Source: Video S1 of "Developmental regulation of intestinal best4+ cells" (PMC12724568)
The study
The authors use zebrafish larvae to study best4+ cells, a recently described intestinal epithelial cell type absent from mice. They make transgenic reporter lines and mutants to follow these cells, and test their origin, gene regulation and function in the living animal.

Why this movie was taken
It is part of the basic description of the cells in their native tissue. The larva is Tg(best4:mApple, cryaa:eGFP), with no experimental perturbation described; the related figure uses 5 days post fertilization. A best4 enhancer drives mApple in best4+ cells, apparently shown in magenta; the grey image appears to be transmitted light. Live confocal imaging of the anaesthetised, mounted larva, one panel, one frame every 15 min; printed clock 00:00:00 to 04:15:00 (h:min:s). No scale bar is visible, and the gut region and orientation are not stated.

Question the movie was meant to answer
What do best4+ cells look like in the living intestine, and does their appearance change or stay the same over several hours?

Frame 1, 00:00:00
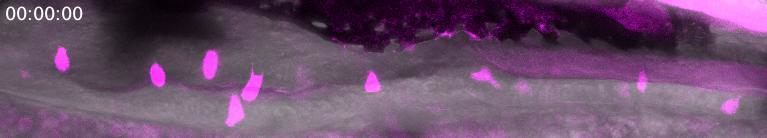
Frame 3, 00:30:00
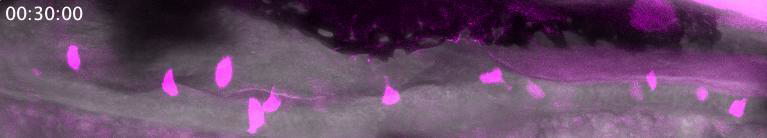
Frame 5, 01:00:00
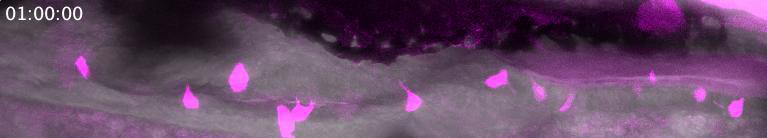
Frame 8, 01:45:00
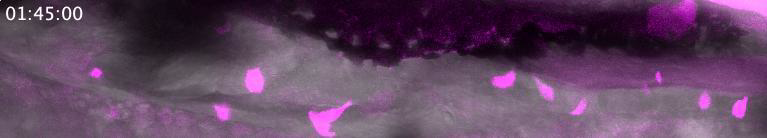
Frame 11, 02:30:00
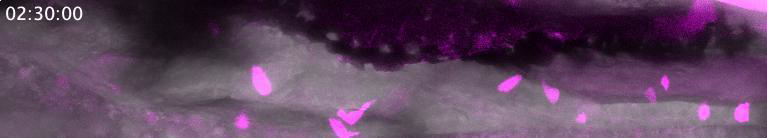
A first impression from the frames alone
One best4+ cell cycles through thin process, prongs, thick arm, necked arm and teardrop while staying bright. Seen: a thin process becomes prongs, then a short point, a thin process again, prongs again (frame 5), a long thick arm (about frames 6-11), a neck with swollen tip (frames 12-14), and a teardrop whose process shortens by frame 18. The body stays bright, so leaving the imaged depth is a poor explanation. Established: mature epithelial cells are usually described as rather stable columns between neighbours, though some gut sensory cells bear processes. Inference: repeated actin-based probing or cytoplasm flow between body and tip is possible, but tilt, overlap with the partner and stretching by the moving wall contribute to an unknown degree.

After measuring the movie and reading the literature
Gut cell swaps one protrusion for another
Over about four hours one best4+ gut cell (n=1) loses a thin process while a second, thicker arm grows beside it and later shortens; this is the very cell and sequence that the authors show and annotate in their Figure 2C.

Does one best4+ gut cell truly change its processes while its body stays in view? In this one cell (n=1) it does, but calling it a cycle is misleading. At the start it carries two short prongs. Followed by hand, the thin left one measures 20 px from the body centre in frame 1, dips, is 19 px in frame 4 and shrinks to 11 px by frame 6. The right one shortens to 9 px in frame 3, grows to 29 px by frame 15 and falls to 17 px by frame 18. Both are present in frame 5, so the thick arm is a second outgrowth. The sequence is a replacement followed by shortening, with no measurable rhythm.

What cannot be tested comes next: true 3D length, actin or myosin, polarity without a lumen dye, and enterocyte controls. Tilt or even stretch of a flat outline can be tested with an affine map. Across 12 frame pairs this cell's median overlap is 0.71, against 0.80-0.89 in four other cells of the same field. It scores below the egg-shaped neighbour's minimum in 11 of 12 pairs, or 9 of 12 at a higher threshold. The exceptions there are two pairs with frame 18, when the arm is short, and one in which the threshold cut off the tip. The test misses small prongs, and turning of a branched solid cell is not excluded. I put real extension at about 80% and real final retraction at about 65%, because projected area falls late and neighbours do leave the imaged depth. Partial saturation makes 'the body stays bright' a weak argument.

The exchange repeats in neither other movie: media-5 shows a related slow shape change in one cell, and media-4 is too coarse. In the main movie several other cells show processes that come or go by eye, unscored.

The source paper reports the finding. Figure 2C is this same cell at 0-300 min, with yellow arrowheads for the apical process and cyan for the basolateral arm. The text says best4+ cells extend and retract protrusions over hours, citing Video S1. Figure S2 could not be seen. Among other papers opened, immature zebrafish enteroendocrine cells extend and retract basal filopodia, and epididymal basal cells do so periodically. What is left is an explicit statement or count of one cell exchanging processes, which the figure already displays. The finding is real in its main part, overstated as cycling, mechanistically untested, and already in the source paper.

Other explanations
1) Turning of a fixed branched 3D cell so that prongs come into view: about 15% as main cause. For: the gut drifts by tens of pixels and neighbours change elongation. Against: four control cells in the same drifting field keep near-affine outlines; not excluded by this test. 2) Leaving the imaged depth: unlikely for the extension, about 35% as the main cause of the final shortening (fr 16-18), where area also falls. The neighbour at x=370-415 is gone by fr 8 and others fade late, so cells do leave the imaged depth. 3) Overlap with the partner: accounts for ambiguous left outlines in fr 4-10, not the free right arm. 4) Stretch by the wall: an even stretch is removed by the affine test; uneven local stretch is untested. 5) Cytoplasm flow into the tip: the swollen tip in fr 12-14 is compatible; untestable with saturation and no volume. 6) Repeated probing: not supported, one rise and one fall of the main arm.

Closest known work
Nearest: PMC12724568 itself (opened): same cell, same movie, same conclusion, with apical and basolateral labels. PMC11112165 (opened): zebrafish enteroendocrine cells at 3 dpf constantly extend and retract basal actin filopodia, lost by 6 dpf; other gut epithelial cells did not show active basal filaments at 3 dpf; some enteroendocrine cells have neuropod-like processes at 7-9 dpf. Same organ and kind of behaviour, different cell type. PMC4754344 (opened): epididymal basal cells extend and retract axiopodia, period 135 min, amplitude 5 um; periodic there, not here. PMC3935946 (listing only): enteroendocrine cell to glia connection by 3D EM. Left as new: only an explicit statement, or count, of one cell exchanging one process for another; the source figure already displays it.

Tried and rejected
Watershed split of the touching pair leaked into the partner in fr 3-10 and some seeds missed; values discarded. 'Beyond body' length gave up to 21 px on the processless egg cell because it is elongated; not used as a control. First seeds for extra control cells missed the cells; redone. First media-5 crop lost the cell; redone. Period fitting not attempted with one rise and fall.

